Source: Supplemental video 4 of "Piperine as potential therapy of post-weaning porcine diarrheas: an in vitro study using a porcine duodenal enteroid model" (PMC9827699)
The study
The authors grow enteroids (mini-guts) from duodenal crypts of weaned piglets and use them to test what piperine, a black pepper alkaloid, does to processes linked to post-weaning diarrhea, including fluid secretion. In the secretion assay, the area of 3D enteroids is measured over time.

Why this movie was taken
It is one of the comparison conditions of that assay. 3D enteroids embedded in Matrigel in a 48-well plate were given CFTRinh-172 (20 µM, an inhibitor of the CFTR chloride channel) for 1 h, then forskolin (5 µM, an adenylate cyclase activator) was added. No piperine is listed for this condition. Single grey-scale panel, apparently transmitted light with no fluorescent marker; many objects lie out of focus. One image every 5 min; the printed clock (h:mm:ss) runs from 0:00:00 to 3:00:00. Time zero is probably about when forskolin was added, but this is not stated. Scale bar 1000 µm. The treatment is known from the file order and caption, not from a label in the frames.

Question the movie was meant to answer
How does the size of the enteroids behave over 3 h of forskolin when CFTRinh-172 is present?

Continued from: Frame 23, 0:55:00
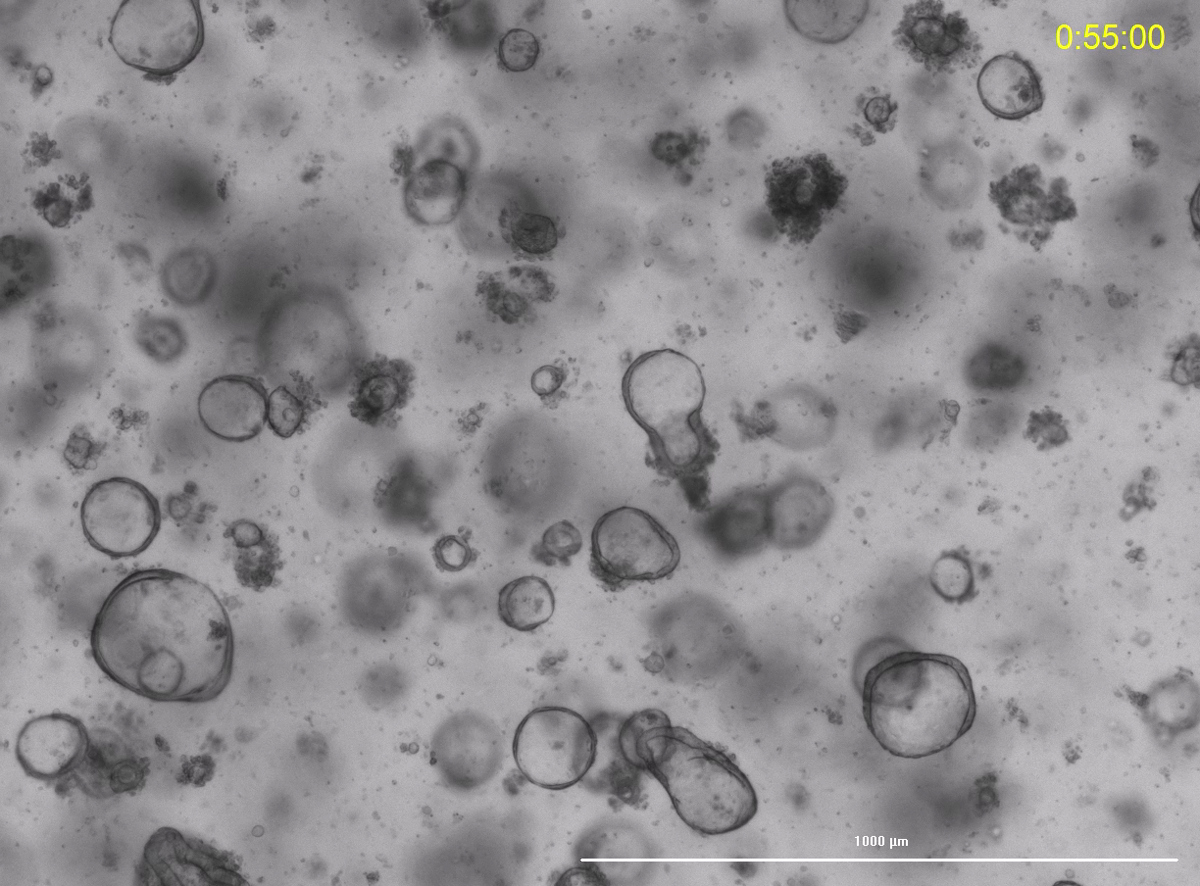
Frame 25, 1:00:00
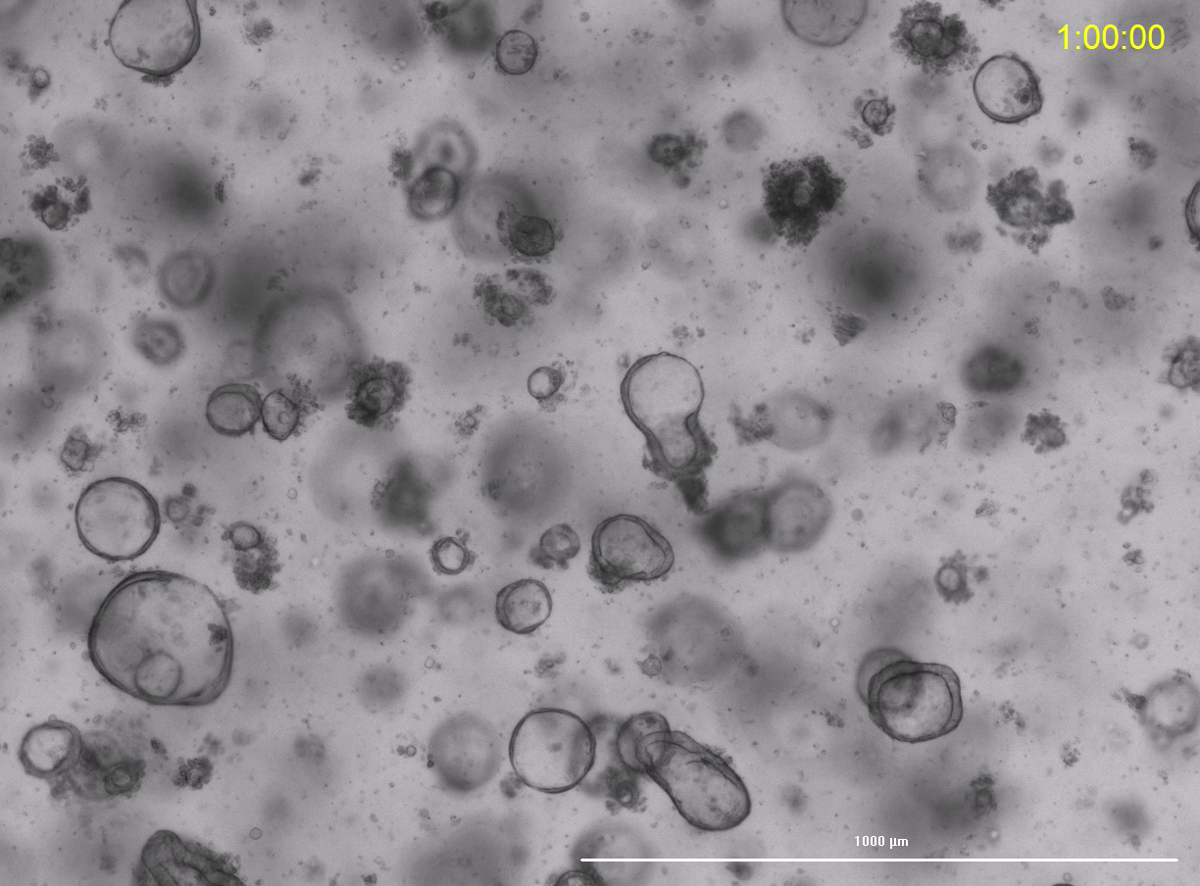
Leaks or reabsorption now outpace secretion in several sacs, while others refill. The double-walled enteroid loses about 35% of its area in five minutes, faster than its earlier loss, and its wall becomes a thick, angular band as the stretched epithelium shortens and recoils. The cyst paired with the angular sac narrows from about 113 to 90 µm, while its neighbour barely changes, so the loss is specific to that one sac. The small cyst ringed by debris above the double-walled enteroid loses well over half its lumen area, its most complete emptying so far. The cyst below the large enteroid gives back about a quarter of its area, after growing by nearly half in the previous interval.

Meanwhile the round cyst beside the large enteroid, which lost half its volume, regains about 10% in area, and the cyst with internal debris grows similarly. An epithelium that refills after losing fluid must have become tight enough again, and it is still secreting an hour in. This fits leak and reseal cycles, although no breach is visible and episodic contraction could also help expel fluid.

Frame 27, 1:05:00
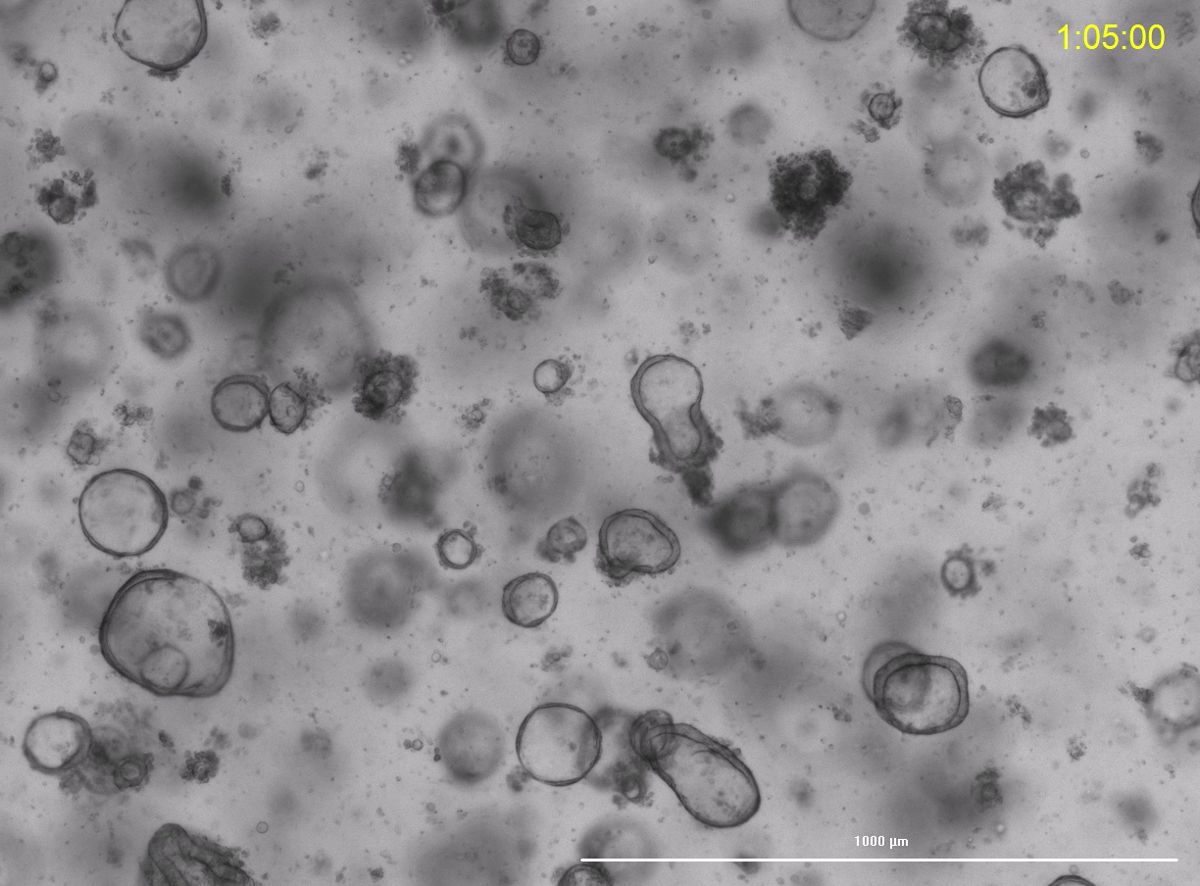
The enteroids continue out-of-phase cycles of filling and loss. The small cyst far above the twin enteroid had regrown to about 70 µm and now falls to about 58 µm, a second loss that returns it to a thick-walled state. A repeat in the same sac supports a breach that reseals and fails again under renewed pressure better than irreversible damage, though no breach is visible.

The twin's upper lobe narrows by about 14% and its wall thickens as stretched cells recoil. Its lower lumen hardly changes, so fluid moving down the neck can explain little of the loss. The small sac attached to the elongated enteroid also crumples, and the large enteroid loses nearly a tenth of its area.

Secretion meanwhile refills others: the cyst paired with the angular sac regains nearly a fifth of its area, the cyst below the large enteroid about as much, and the round cyst beside it about a tenth. Ion and fluid secretion therefore persists after an hour, with CFTRinh-172 present.

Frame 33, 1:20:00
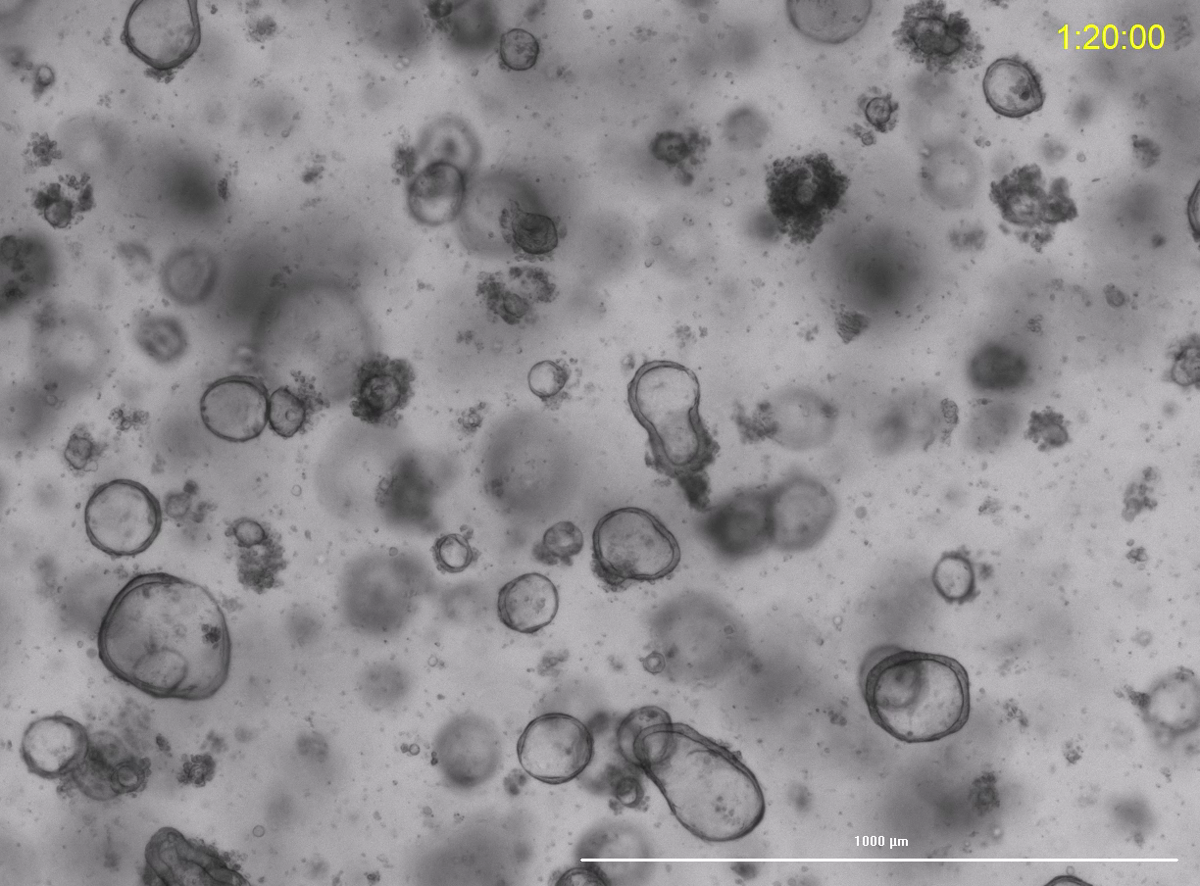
Several enteroids now repeat the same cycle: the epithelium refills its lumen over 10 minutes or more, then loses fluid within a single 5-minute step. The round cyst beside the large enteroid creeps up to about 153 µm by 1:10, then drops to about 128 µm by 1:15, roughly 40% of its volume if spherical, as its wall thickens. The twin's upper lobe widens until 1:15 and then falls back. The cyst beside the elongated enteroid, which had held its fluid, loses about a fifth of its area after 1:15.

Slow filling and abrupt loss fit steady secretion interrupted by tension-triggered leaks, though no breach is visible. The round cyst failed at about 167 µm before, so its epithelium may now yield at lower stretch.

Secretion continues: the double-walled enteroid regains about 40% in area by 1:15 before slipping back, the cyst paired with the angular sac gains about 30%, and the crumpled sac on the elongated enteroid rounds out again. Average area could therefore plateau while CFTRinh-172-treated cells still secrete.

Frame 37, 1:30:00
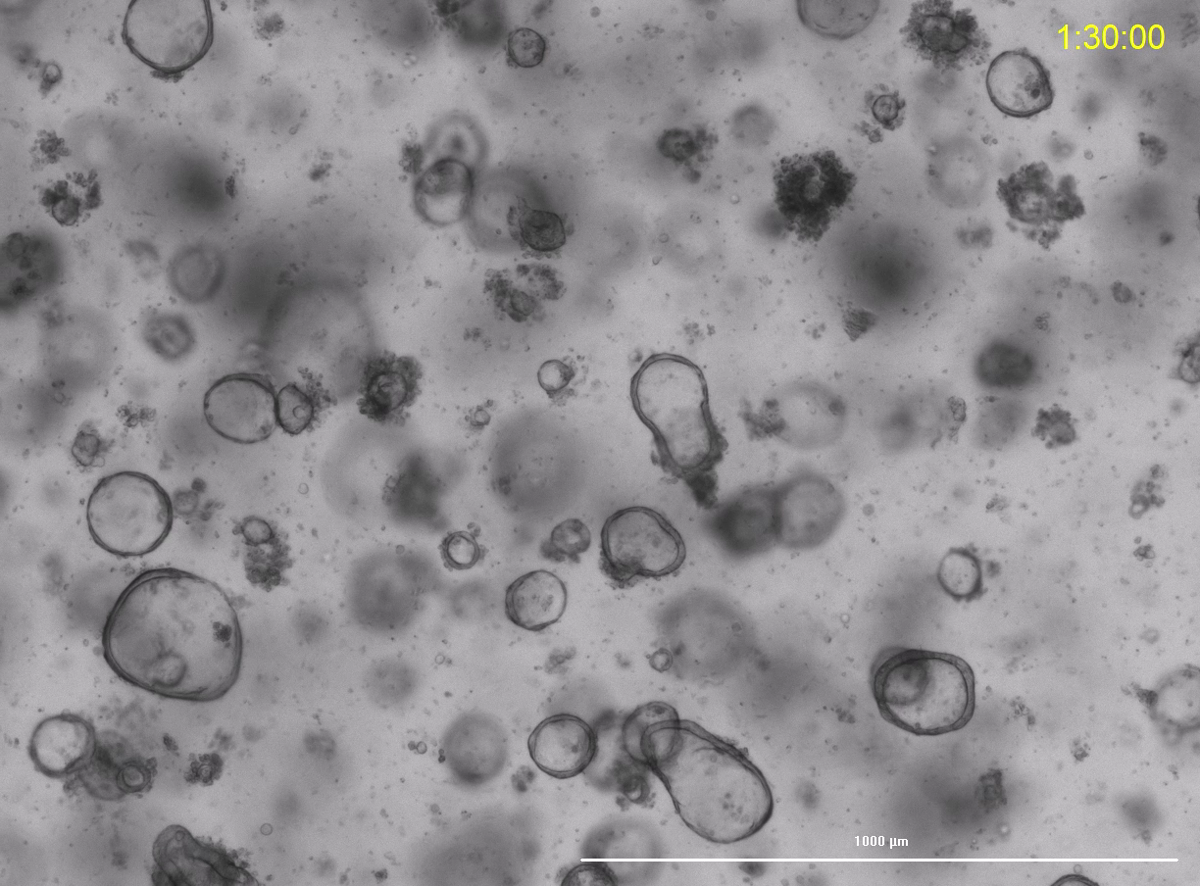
Secretion is still refilling most enteroids, with no sign of fading by 90 minutes. The round cyst beside the large enteroid widens steadily from about 127 to 143 µm. If spherical, it gains volume at roughly the rate of its previous refill, so CFTRinh-172 is not progressively shutting secretion down here. The cyst paired with the angular sac gains about 15% in area, the cyst with internal debris about a quarter, and the large enteroid about a tenth.

The twin enteroid's neck and debris-covered lower lobe now widen along with the upper lobe, so a shared lumen looks likely. The lower wall, which earlier hardly changed, is probably stiffer but can yield.

Losses remain local. The cyst beside the elongated enteroid keeps its size until 1:25, then loses nearly a fifth of its area as its wall thickens. The thick-walled enteroid below the twin buckles inward along its lower side, as expected when pressure falls, though contraction could contribute.

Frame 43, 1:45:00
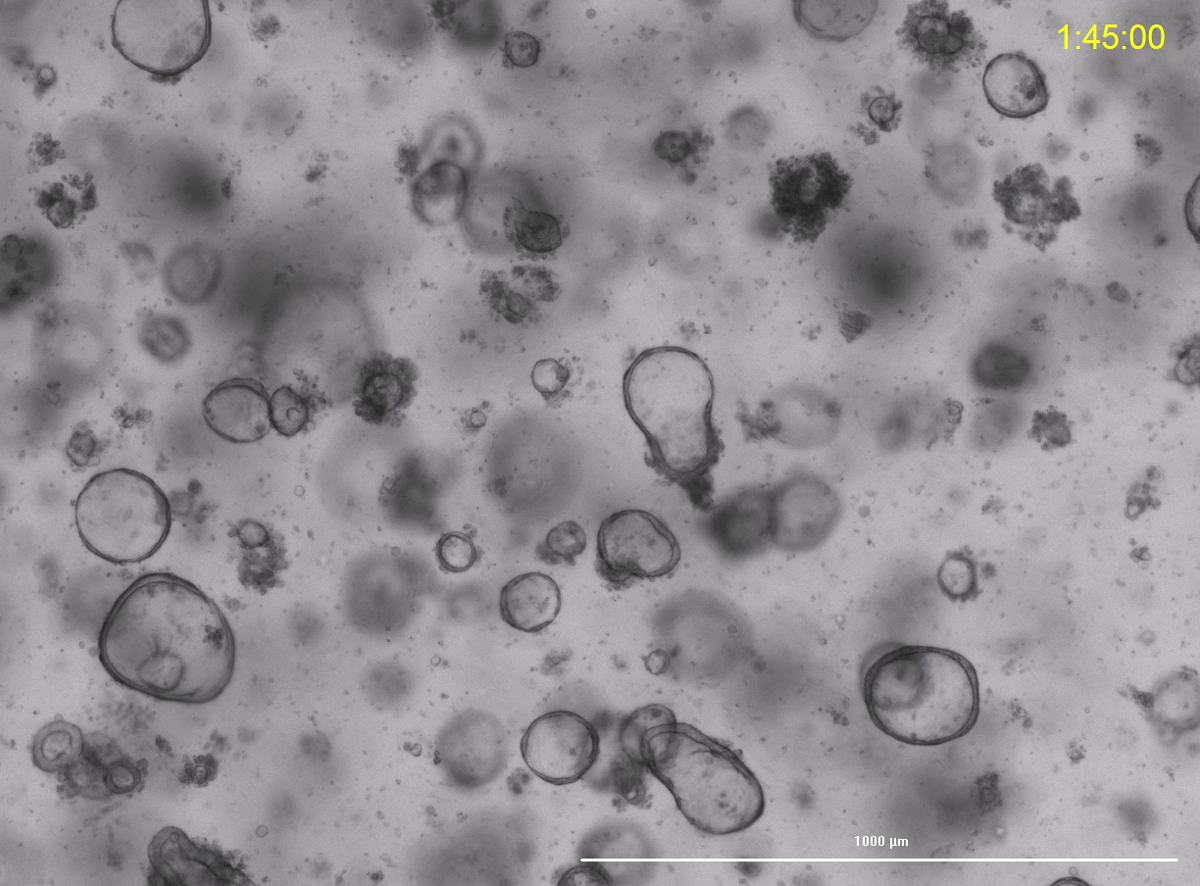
The epithelium keeps secreting, though not every sac fills evenly. The round cyst beside the large enteroid widens from about 143 to 160 µm. If spherical, it gains about a quarter of a nanolitre in each step to 1:40, matching its earlier refills, but less than half that in the last five minutes, so leak or back-pressure may be catching up with secretion. It has passed 153 µm, where it last failed, so my idea that its wall now yields at lower stretch looks doubtful; rupture thresholds probably vary. The double-walled enteroid and the cyst beside the elongated one gain about a quarter to a third in area, and the twin's upper lobe rounds out into a thin-walled dome while its lower lobe stays narrow.

Losses remain abrupt and local. The cyst below the large enteroid nearly empties by 1:35: its lumen shrinks to about half its former width and the recoiled epithelium crowds it as a tall, thick ring, with little refilling by 1:45. The large enteroid loses about a tenth of its area by 1:40, then begins to refill. The isolated cyst shrinks by 1:35 but refills by 1:45, while the elongated enteroid narrows and buckles. Rapid refilling again favours leak and resealing over lost secretion, though no breach is visible.

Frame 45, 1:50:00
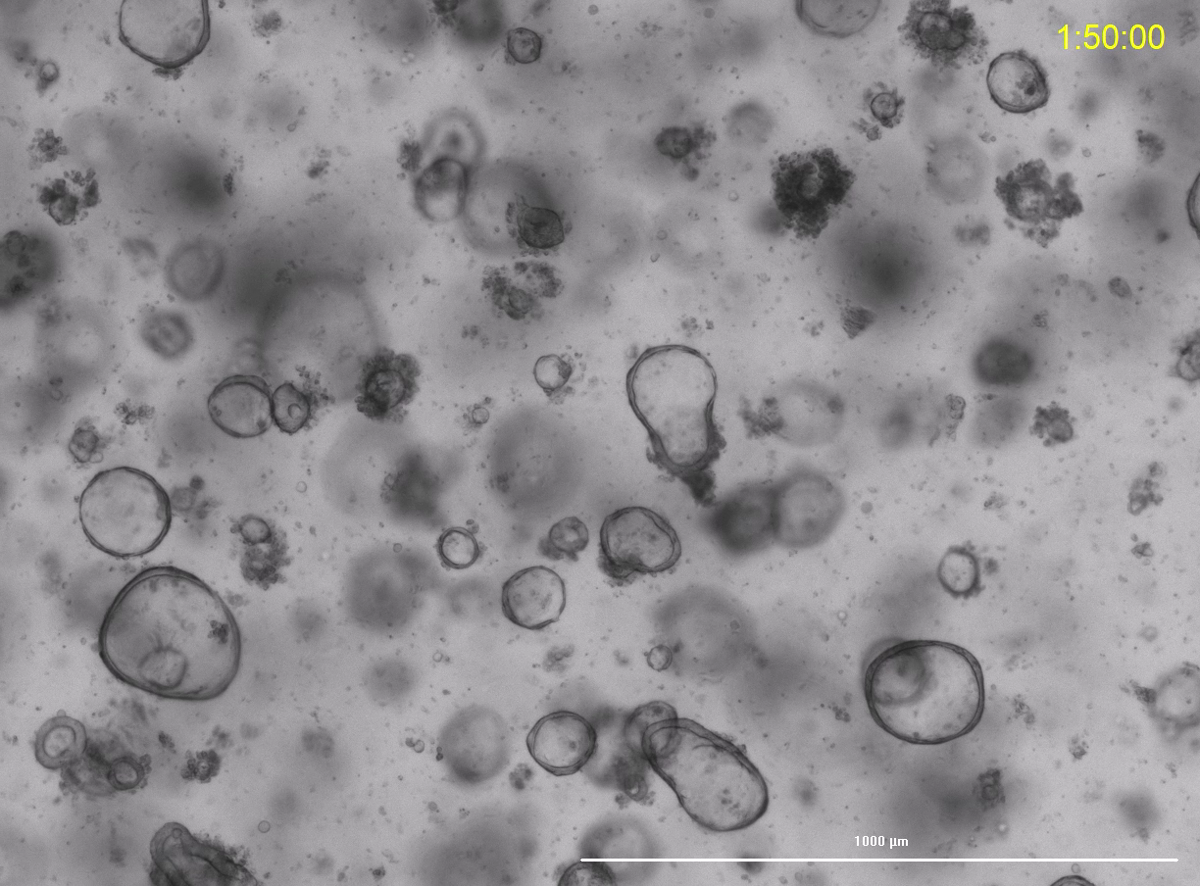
Secretion is still inflating some enteroids, while others have tipped into net fluid loss. The large enteroid and the double-walled enteroid each gain about 7–8% in area, and the isolated cyst continues to enlarge slightly, so the epithelium is still driving fluid into lumens nearly two hours in, with CFTRinh-172 present.

The cyst beside the elongated enteroid loses roughly a fifth of its area, falling from about 128 to 113 µm, and its wall thickens as the stretched epithelium recoils. This is at least its third loss after a refill, again favouring leak and reseal over declining secretion. The round cyst beside the large enteroid ends its steady refill, slipping from about 160 to 154 µm, a much smaller loss than its earlier drops. A small leak, or one that began just before this frame, could explain this; no breach is visible.

The twin's upper lobe barely changes, so its inflow and outflow are probably near balance.

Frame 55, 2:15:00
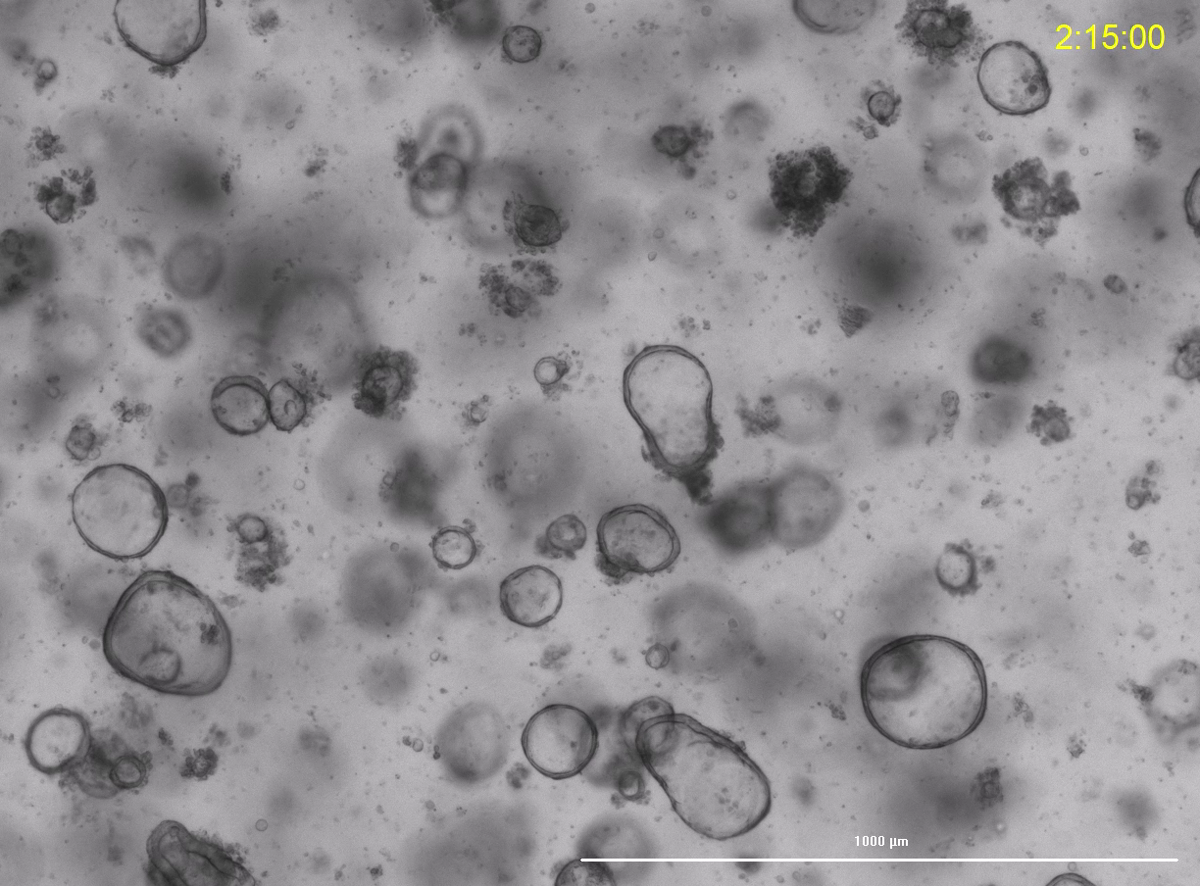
The epithelium continues to secrete past two hours, and the large enteroid now shows its clearest abrupt loss. It gains about 20% in area by 2:05 and barely changes by 2:10. In the next five minutes it loses about 30%, or roughly 40% of its volume if its depth shrinks in proportion. Its wall thickens and turns angular, as expected when stretched cells recoil, which again favours a sudden leak, though no breach is visible.

The cyst below it, which had nearly emptied, refills steadily. Its lumen widens at each step from about 43 µm at 1:50 to nearly twice that by 2:10, while the tall ring of epithelium thins. The cells therefore kept their ability to secrete, and to hold fluid again, after almost complete loss.

The double-walled enteroid gains about 15% in area, the cyst beside the elongated enteroid about a quarter, and the one with internal debris about 40%. The round cyst regrows to about 166 µm by 2:05, then slips to 158, while the cyst paired with the angular sac shrinks over two steps, so not every loss is abrupt.

